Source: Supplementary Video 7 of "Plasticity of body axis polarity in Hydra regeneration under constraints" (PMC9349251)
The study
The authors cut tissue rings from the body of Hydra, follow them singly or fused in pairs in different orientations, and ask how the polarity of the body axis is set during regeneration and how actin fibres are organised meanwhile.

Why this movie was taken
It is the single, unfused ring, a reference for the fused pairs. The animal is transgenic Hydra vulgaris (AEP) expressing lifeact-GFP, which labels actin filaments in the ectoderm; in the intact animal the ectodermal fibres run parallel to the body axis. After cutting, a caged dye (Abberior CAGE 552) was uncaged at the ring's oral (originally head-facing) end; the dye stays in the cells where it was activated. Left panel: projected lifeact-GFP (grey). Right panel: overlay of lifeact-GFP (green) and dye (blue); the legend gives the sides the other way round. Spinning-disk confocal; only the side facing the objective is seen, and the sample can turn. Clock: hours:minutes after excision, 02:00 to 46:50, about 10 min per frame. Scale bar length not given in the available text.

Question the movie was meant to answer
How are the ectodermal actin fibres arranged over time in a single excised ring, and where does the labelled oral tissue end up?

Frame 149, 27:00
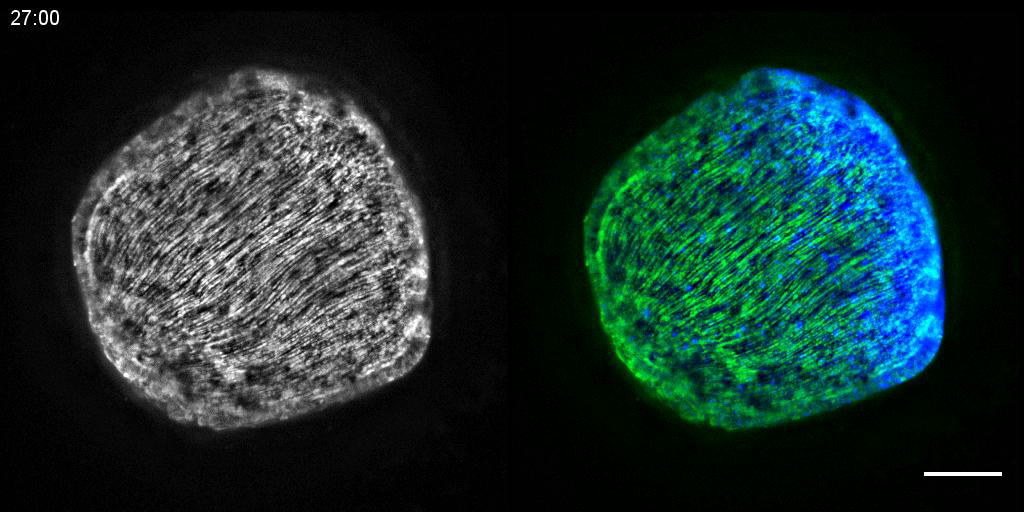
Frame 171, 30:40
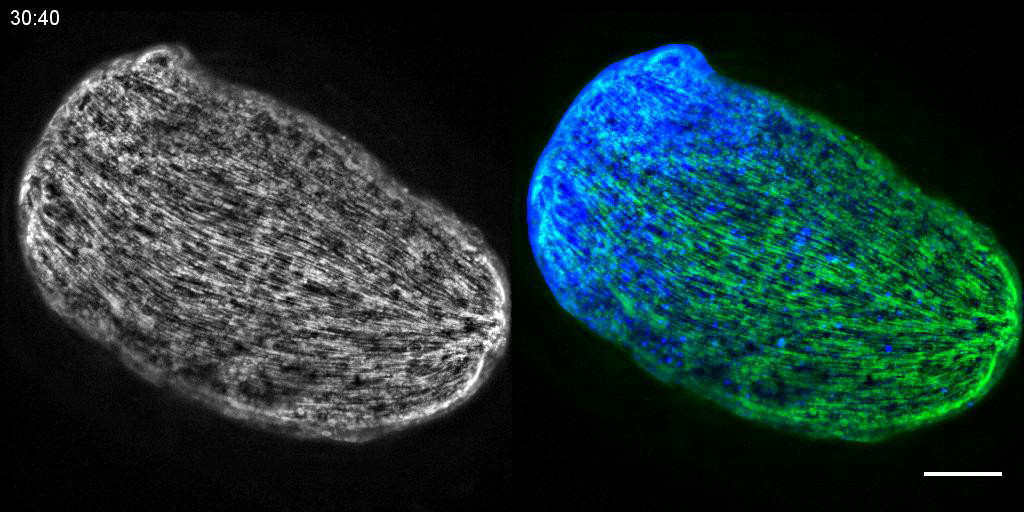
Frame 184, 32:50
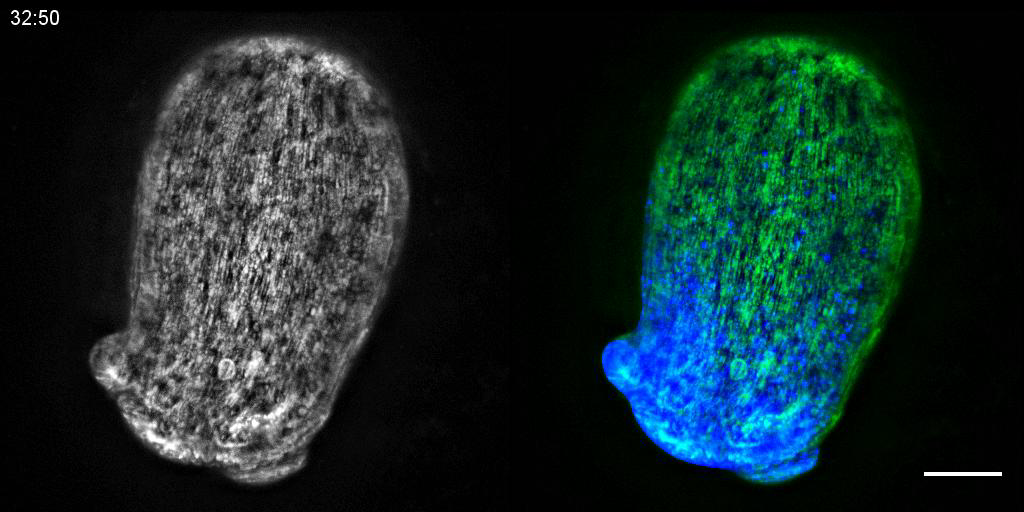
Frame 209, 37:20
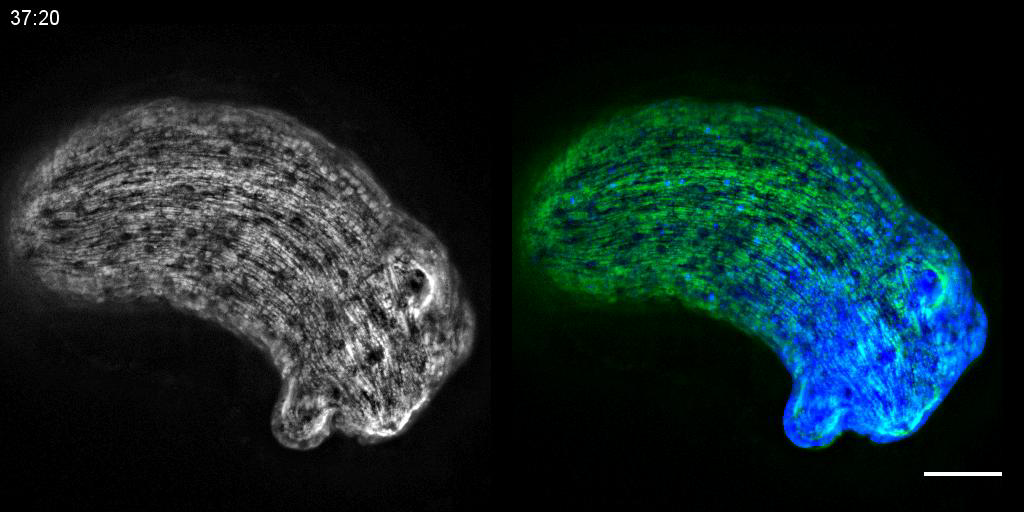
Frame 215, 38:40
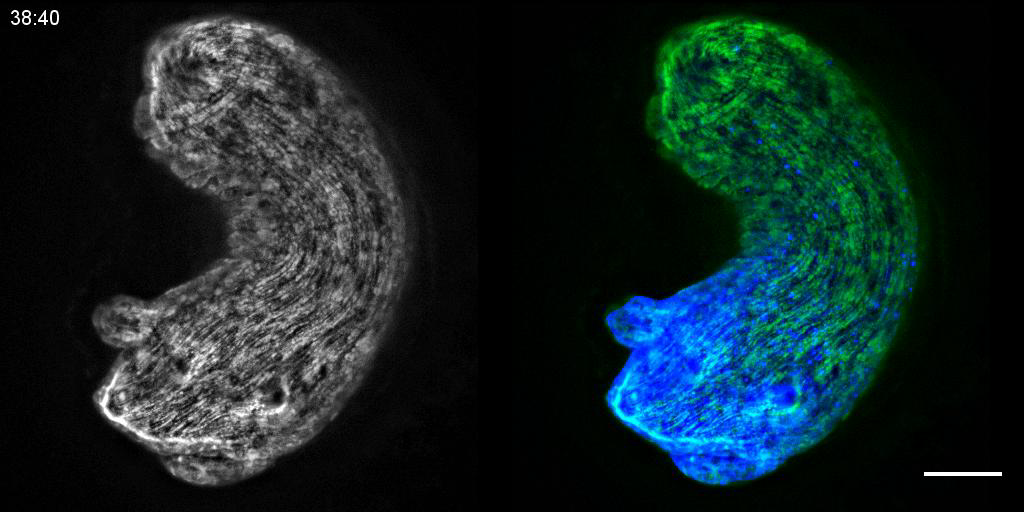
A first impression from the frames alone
Several tentacle-like lobes first stand out within an hour of a large deflation, then mostly flatten. Seen: at 31:00 the inflated oral end is smooth. The outline loses a third of its area by 31:20, and at 32:20 two round dye-bearing knobs stand on opposite shoulders with a bumpy edge between them. By 33:40 the refilled, elongated body shows one corner and a loop of curved fibres instead. A knob then persists from 34:00. Inference: low pressure may reveal buds already specified but held flat by wall tension, or buckling may itself contribute to where they form. Either reading links cavity pressure to the visible timing of tentacle emergence.

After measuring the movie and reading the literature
Young Hydra tentacles first show after shrinkage
In one regenerating Hydra ring, small knobs appear on the head end 50 to 60 minutes after the hollow tissue abruptly shrinks, but they behave like ordinary young tentacles that show when the body is stretched out and are lost from the outline when it is round, and they persist as it partly refills.

The test that would settle this, deflating tissue at a chosen time with a tentacle-fate marker, cannot be made on these movies. What follows is timing and shape in one animal with one deflation at the relevant age.

The first reader saw lobes stand out after a deflation, then flatten on refilling, and proposed that cavity pressure sets when tentacles become visible. The events are partly there. The outline loses 34% of its area between 31:10 and 31:20; at 32:20 two dye-bearing knobs stand on the oral shoulders. A bump measure that finds later tentacles reaches 4 px in 0 of 18 inflated frames before, and 10.3 px at 32:20.

The flattening is not there. From 32:20 to 37:00 the knob reaches 4 px in 22 of 27 frames and does not shrink as area rises to 117,000 px. It leaves the outline for two frames at nearly unchanged area, when the body is rounder. The opposite fibre loop stays put, becomes a ring and then a tentacle.

Posture tracks visibility better than area: after the deflation the knob shows in 21 of 22 elongated frames and 1 of 11 rounder ones (cut chosen afterwards, frames not independent).

Several results weaken my reading. The five smallest frames have no knobs, but all are round, so they do not cleanly refute pressure. Seven inflated frames were elongated yet scored under 4 px: young age or high pressure would both explain that. Refilling stayed below the earlier peak. The detector also missed lobes visible by eye at 180, 194 and 205. Faint shoulder corners before deflation fit early buds under either account. Three earlier falls left no lobes, but that tissue was younger.

Of five other movies, two could be judged, with limits, and in neither did tentacles wait for a clear deflation; a third, Movie 2, is ambiguous and could fit the first reader.

Figure 4 and Supplementary Figure S1D show this ring only at 2, 10, 24 and 47 h; the text mentions inflations and abrupt shrinkages but not tentacle timing. The nearest paper, PMC8664257, finds that mechanical input is needed for the head organizer rather than for tentacle development. PMC5576072 describes muscle-process rings at emerging tentacles.

I put ordinary tentacle emergence that happened to follow one osmotic cycle at about 75%, and flattening of existing buds near peak inflation at about 18%. Identity of the 32:20 lobes with the later tentacles is inferred, since cells were not tracked across the quarter turn. Little is new.

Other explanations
(1) Buds already specified and held flat only near peak inflation: about 18%. For: faint bumps before, 7 elongated inflated frames without clear knobs, knobs within an hour of deflation. Against: knob persists in 22 of 27 frames while area rises to 117,000 px; later area reaches about 132,000-134,000 px (257, 259) with long tentacles out, but by then they are mature. Not excluded.
(2) Buckling on deflation sets tentacle sites: about 3%. Against: no lobes after three earlier falls; late onset. But the earlier tissue was younger, so this is weak for competent tissue.
(3) Lobes at 181 are a passing contraction unrelated to tentacles: about 3%. For: gone for 20 minutes, and no cell tracking. Against: shoulder position, dye, persisting knob, fibre loop that becomes a tentacle.
(4) Splice or imaging artefact: under 1%; structure and clock continuous, both panels agree.

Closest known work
Nearest: PMC8664257 (opened, keyword passages). Same: regenerating Hydra with osmotic inflation-deflation cycles, tentacles as the read-out. It concludes that mechanical input is required for the head organizer 'rather than the execution of the downstream morphogenetic program of tentacle development'. Different: it varies osmolarity and does not time bumps against single deflations in the passages read.
PMC5576072 (opened, keyword passages): endodermal muscle-process rings when tentacles start to evaginate, including head regeneration; the arc here is in an ectodermal reporter.
PMC11925399 (opened, keyword passages): ruptures at actin foci when fibres contract in inflated spheroids. PMC11740953 (opened, keyword passages): actin defects and head shape. PMC9349251: source.
Left as new: only the within-animal timing, and the posture dependence of young tentacle visibility, in one animal; neither is a surprising result.

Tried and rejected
Curvature counts swamped by edge speckle; discarded, and they did not separate before from after. A 30 px rolling disk gave the same zero-before pattern but missed small knobs, including 181 at threshold 20. A check returned no output. Solidity is confounded by bending. Area curves of other movies are compromised by field edge and blur. An area-only argument against pressure, used in my first draft, was weakened after a check showed that the smallest frames are also the round ones; probability lowered from 85% to 75%. Searches 17-20, 26, 27, 35, 36 found no paper linking single deflations to tentacle timing (open-access titles and abstracts only).

